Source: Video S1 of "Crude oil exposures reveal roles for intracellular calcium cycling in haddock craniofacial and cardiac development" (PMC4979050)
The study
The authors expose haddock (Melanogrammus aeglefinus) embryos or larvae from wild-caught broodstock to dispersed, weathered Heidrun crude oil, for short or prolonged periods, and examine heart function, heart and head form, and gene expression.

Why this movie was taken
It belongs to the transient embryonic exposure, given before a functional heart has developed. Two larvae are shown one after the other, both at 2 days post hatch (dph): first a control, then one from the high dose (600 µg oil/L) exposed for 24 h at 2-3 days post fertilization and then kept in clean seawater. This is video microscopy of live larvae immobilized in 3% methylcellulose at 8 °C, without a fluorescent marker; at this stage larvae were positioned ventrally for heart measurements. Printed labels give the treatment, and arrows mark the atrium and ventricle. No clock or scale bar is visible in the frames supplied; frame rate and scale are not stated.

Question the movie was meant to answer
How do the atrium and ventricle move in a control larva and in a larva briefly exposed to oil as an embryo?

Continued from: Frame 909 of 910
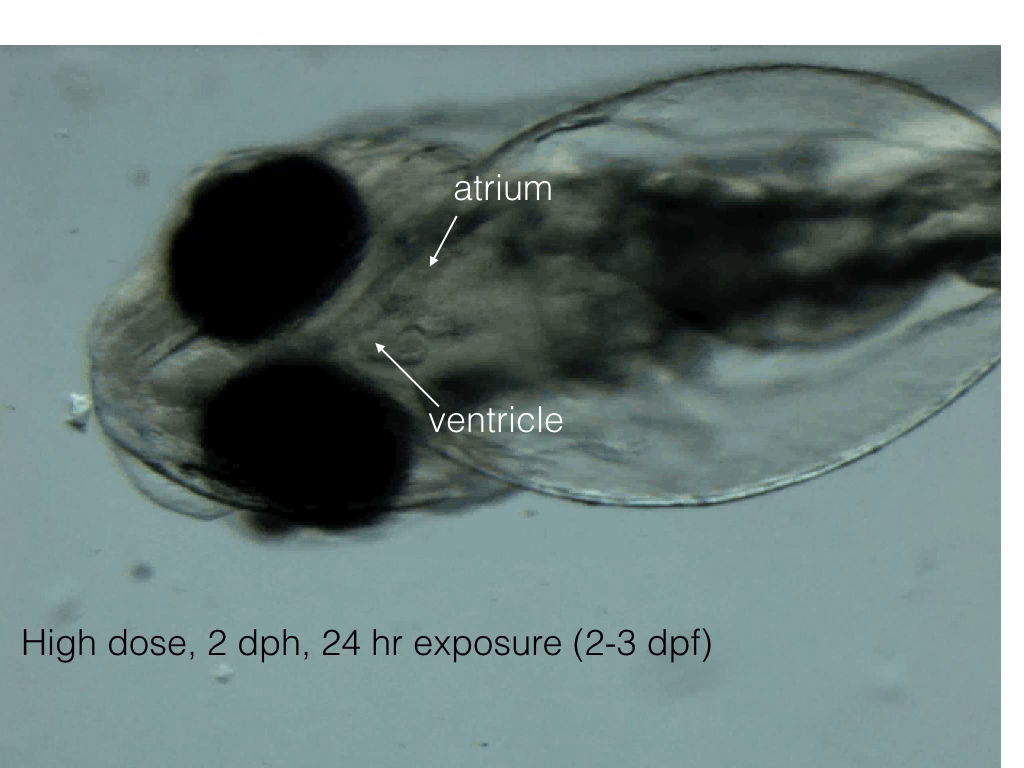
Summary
The larval heart pumps in series: the atrium loads the ventricle, which ejects blood toward the gills. Calcium-driven contraction and repolarization must alternate reliably in both chambers. No clock is shown, so times are frame numbers.

In the control (frames 1 to about 453), the ventricle widened to a similar rounded state and emptied about every 32 frames, three times in each long interval, with no dropped beats. The atrium's border was hooked while the ventricle filled, swung away from the midline just before each ejection, and returned as the ventricle emptied. This order suggests steady pacing and reliable atrioventricular conduction.

From frame 455 the oil-exposed larva had a blunter head, a more distended fluid space around the abdomen and a small, crumpled ventricle. Its atrium beat about every 31 frames throughout: edges appeared at its rear, then along its outer side, and the wall at the atrioventricular junction then arched (near frames 499, 559, 653 and 873, for example). Its ventricle never filled or emptied like the control's. The small ring seen beside it was that junctional arch closing over the ventricle's rear end, and the ventricular outline otherwise shifted only slightly with each beat, probably passively.

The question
The movie answers it for these two larvae. In the control both chambers move in sequence; frames 1 and 289 show the ventricle full and emptied. In the exposed larva the atrium beats regularly but the ventricle is silent or nearly so (compare frames 581, 593 and 601 for one atrial beat), so it probably ejects little or no blood. Other work on haddock reports small, silent ventricles in 54% of exposed animals at hatch (PMC5302885). If both clips play at the same speed, the two atria beat at nearly the same pace, so slowing of the pacemaker does not explain this larva's failure. The movie cannot separate blocked conduction from ventricular muscle that cannot respond, and one larva per treatment, differing slightly in pose, cannot show that oil produced the difference.

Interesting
First, fluid swells the space around the abdomen, while no comparable swelling is evident around the heart. Haddock larvae normally keep water in a space beneath the skin, and because they are more dilute than seawater, circulatory failure should make them lose water; edema fluid is thought to move in from other tissues (PMC5302885). The distension is clear, its cause a guess. Measuring fluid osmolality and staining ionocytes, alongside larvae with heartbeat blocked without oil, would separate failed ion regulation from poor circulation.

Second, the abdomen carries spaced dark cells in the control but a more continuous dark mass in the exposed larva. Melanophore migration, dispersion of their pigment or a compressed abdomen could explain this. I am unsure, since tilt and focus differ. Matched dorsal and ventral views with a melanophore marker would test it.

Third, a regularly beating atrium beside a silent ventricle puts the fault at or beyond the atrioventricular junction. I trust the atrial rhythm, but not any one cause of the silence. Calcium or voltage dye would show whether the impulse reaches the ventricle after each atrial beat, pacing the ventricle directly would show whether its muscle can contract, and tracking blood flow would show whether anything is ejected.

